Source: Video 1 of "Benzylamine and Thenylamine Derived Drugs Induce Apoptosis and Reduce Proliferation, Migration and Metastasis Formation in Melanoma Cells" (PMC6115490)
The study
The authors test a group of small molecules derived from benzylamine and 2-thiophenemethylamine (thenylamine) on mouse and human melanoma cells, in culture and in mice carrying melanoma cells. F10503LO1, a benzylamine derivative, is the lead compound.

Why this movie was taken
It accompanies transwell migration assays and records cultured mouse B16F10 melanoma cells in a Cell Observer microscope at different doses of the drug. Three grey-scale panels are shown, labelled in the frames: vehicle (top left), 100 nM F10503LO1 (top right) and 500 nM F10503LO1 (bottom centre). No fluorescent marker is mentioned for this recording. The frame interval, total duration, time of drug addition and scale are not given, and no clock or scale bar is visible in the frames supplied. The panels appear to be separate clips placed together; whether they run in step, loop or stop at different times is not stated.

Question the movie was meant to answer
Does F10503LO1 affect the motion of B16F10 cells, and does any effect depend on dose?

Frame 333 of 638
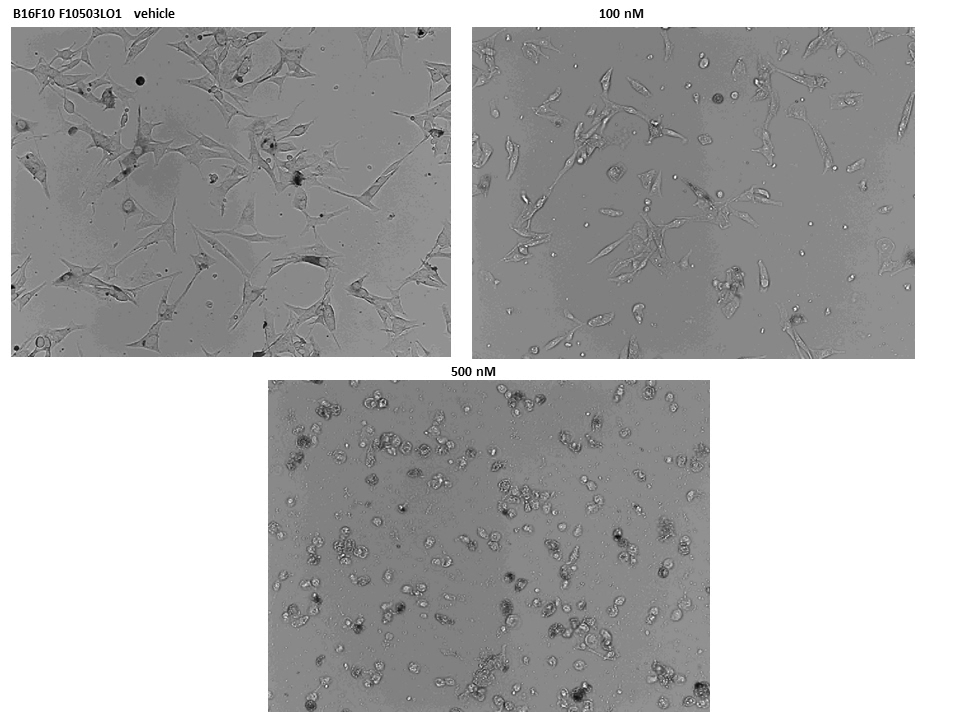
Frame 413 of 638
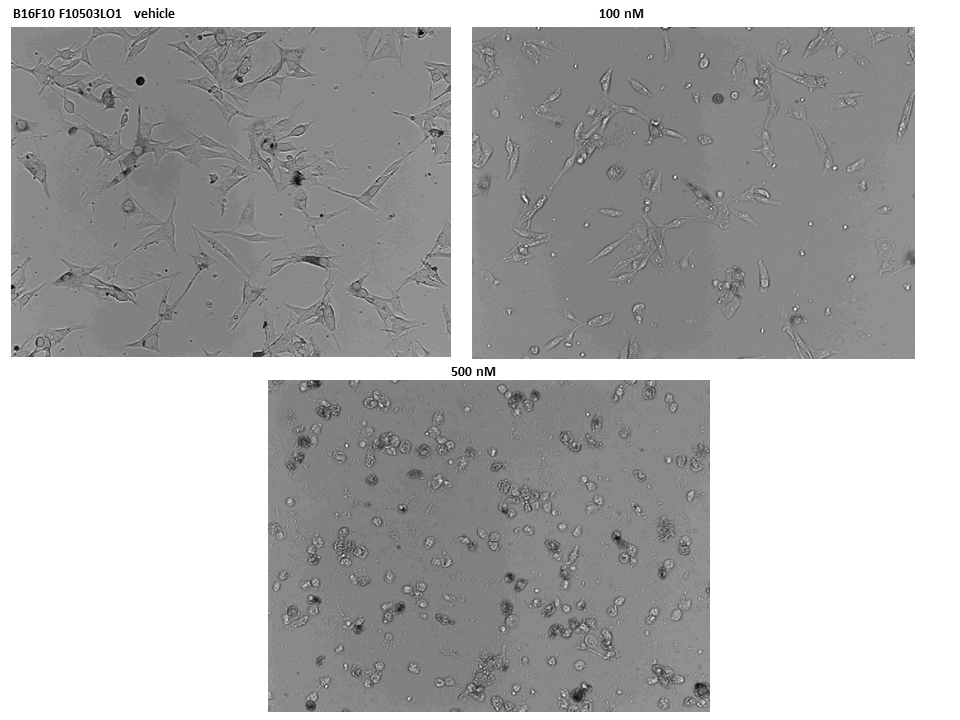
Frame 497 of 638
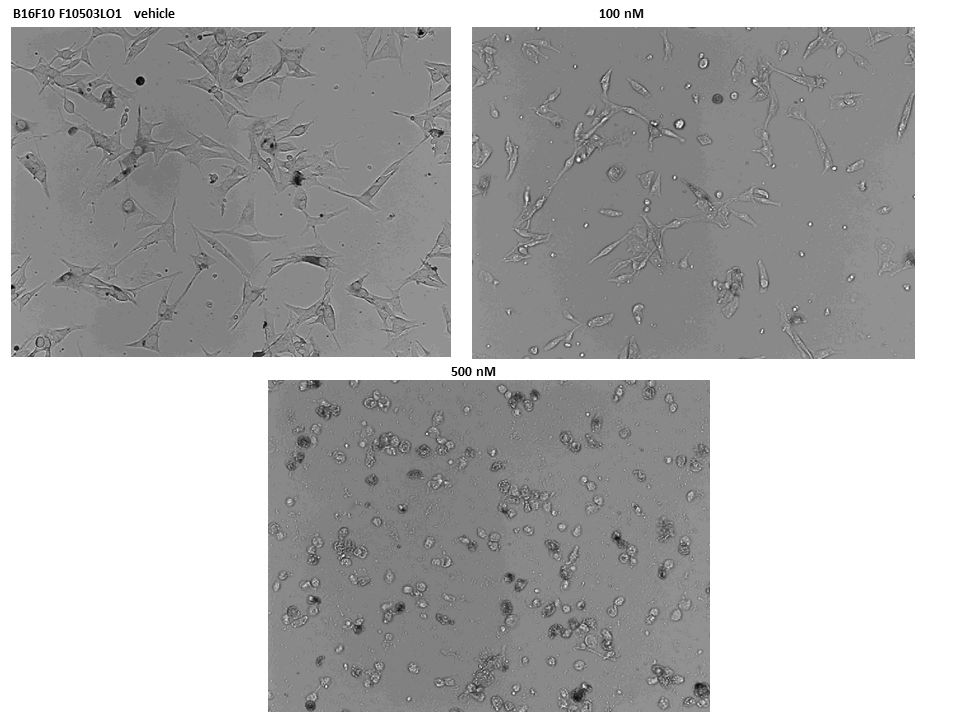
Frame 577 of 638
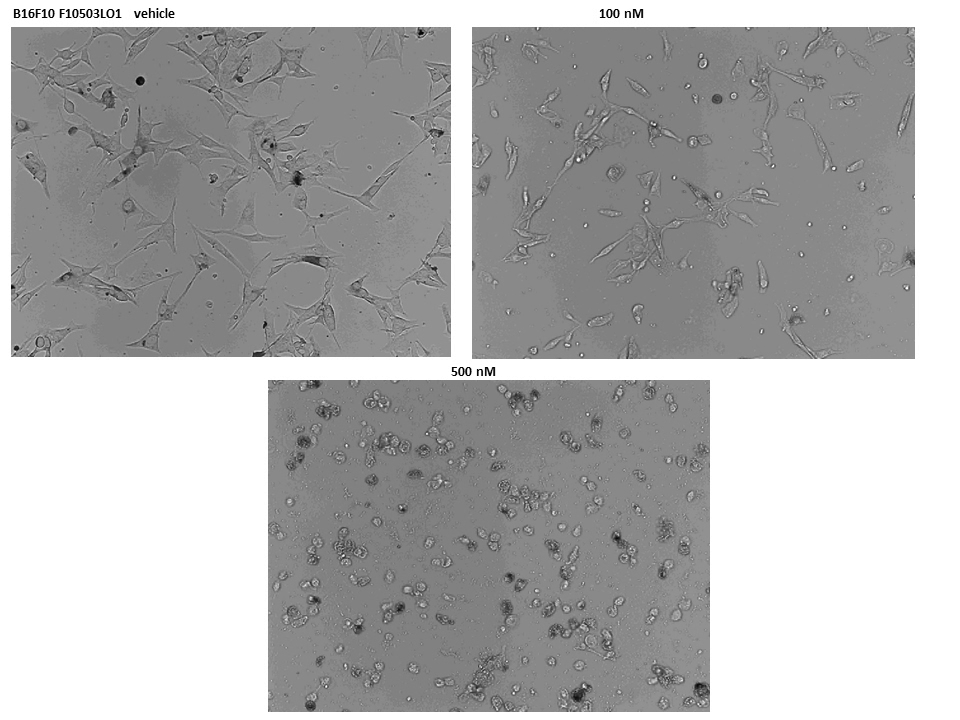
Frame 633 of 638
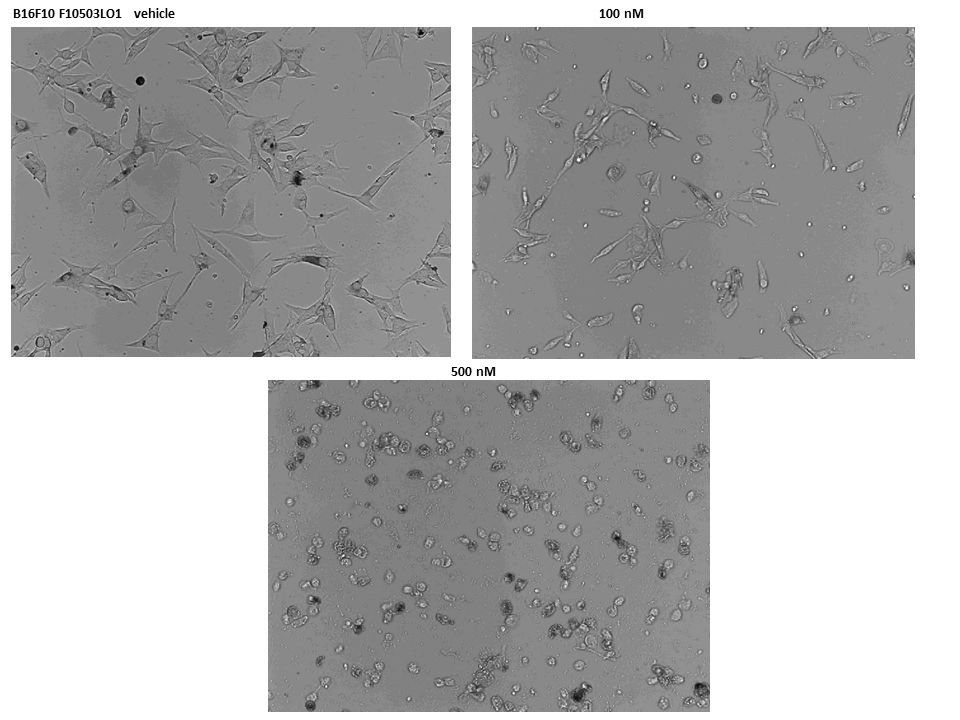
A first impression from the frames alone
Cells at 100 nM stay spread but become almost as still as the dead 500 nM culture. In the frames, nearly every attached cell keeps its outline and place from about the clip's fifth image to its end. Vehicle cells change shape and neighbours within ten images. Drugs that disrupt actin or adhesion usually also change cell shape, by retraction, rounding or arborisation. Loss of movement with shape preserved is a less usual combination. By inference it could be blocked protrusion and adhesion turnover, a metabolic or energy stall, or death in place without detachment. A different frame interval remains possible, though the shared jump at the fourth image argues against it.

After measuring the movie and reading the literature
Spread melanoma cells stand still at low drug dose
In the single 100 nM culture filmed, nearly all tracked cell patches keep their place and outline from the first image to the last while untreated cells crawl and reshape; the paper already reports the loss of movement, but the film cannot show whether these cells are paralysed or dead.

What cannot be tested comes first. The film has no clock, viability dye, washout or replicate field, so neither the cause of the stillness nor whether the spread cells are alive can be settled.

What is seen is clear. Untreated B16F10 cells crawl, extend and withdraw processes and change neighbours. In the one 100 nM field, 39 of 43 tracked patches kept place and texture over 34 images, with a median shift of 0.20 px; over 35 vehicle images 0 of 40 did, and the median shift was about 10 px. Elongated patches behaved like the rest (19 of 21), so debris does not carry the result. The dead 500 nM culture scored 57 of 60 over 19 images. Change inside cells was equally low at 100 nM and in the dead culture. Contrast-matched vehicle still moved, and distortions of 2-3 px were detected; finer creep or ruffling would be missed.

Some measurements go the other way. Whole-field correlation at 100 nM declines slowly, 3 of 41 patches change from first to last image, unregistered tiles from frame 433 match poorly (33% above 0.8), and blur does not explain this. Small slow change is therefore present.

The first reader's observation holds with one correction: the cells do not become still. All 41 patches are still before the jump, so whatever stopped them came earlier.

A shorter interval would have to be roughly 17-34 times shorter. One loose cell blebs, rounds and fades to a ghost within about 30 images, which argues against that and against a fixed dish, though it is a single cell. A damaged well remains possible.

Spread shape and the paper's viability curve favour life; absent interior change favours death. Blocked protrusion, adhesion turnover or energy stall is untested; mitochondrial potential was measured only at 0.5 and 5 uM. Video_2, MalMe-3M at 200 nM, begins mobile and slows as cells round up, so it does not repeat the pattern.

The source paper states that motion is rapidly blocked at moderately toxic doses and plots 100 nM falling from about 12 to 1 um/min in about 35 min. The main fact is already published. Left over are the preserved outlines and a clip that begins with the cells already stopped, so it does not show the plotted decline. Slowing of spread cells by an actin stabiliser is known. A timed washout with a viability dye would decide between paralysis and death.

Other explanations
1) Shorter frame interval at 100 nM (about 10%). Change over 34 images (0.831) falls between one and two vehicle images (0.864, 0.743), so it would need to be roughly 17-34 times shorter. One bleb-to-ghost sequence argues against it. No timestamps; open.
2) Chemically fixed dish (about 3%). The blebbing cell argues against it, but it is one loose cell that drifted in.
3) Damage unrelated to the drug, such as a cold, light-damaged or mishandled well (about 15%). One field, no replicate, and a lower contrast-mask cell coverage (15.8% against 25.9%). Cannot be excluded.
4) Low contrast or compression hiding motion (about 2%). Rejected for motion above 1-2 px.
5) Frozen or repeated frames (<1%). Panel updates at normal cadence and one cell crosses it.

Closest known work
PMC6115490 (source, opened): nearest; same cells, drug and dose, motion loss plotted. Left as new: only preserved outlines and arrest already complete at image one, in one field. PMC9403840 (opened): actin-stabilising miuraenamide A slows RPE-1 cells (0.346 to 0.124 um/min) while spread area and focal adhesions rise; same in slowing spread cells, differs in being partial, with a known target and a shape change. PMC10278600 (opened): screen for drugs that lower speed without morphological side effects; same category, other drugs and cells. PMC4159146 (opened): B16F10 random motility; speeds missing from extracted text, not used. PMC5507264 (opened): no speed found. PMC5400615 (abstract only): genistein reduces B16F10 migration but elongates cells.

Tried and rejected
Onset within the clip: rejected, 41 of 41 patches still before the jump. Low contrast or compression: rejected above 1-2 px. Stillness carried only by compact debris: rejected, elongated patches 19 of 21 still. Focus change as the cause of slow residual change: blur matching barely helped. Frozen clip: rejected. Interval from a round vehicle cell: inconclusive. Repeat in Video_2: not seen. A check failed on memory, redone as a check. Two searches for this drug returned only the source paper as relevant.

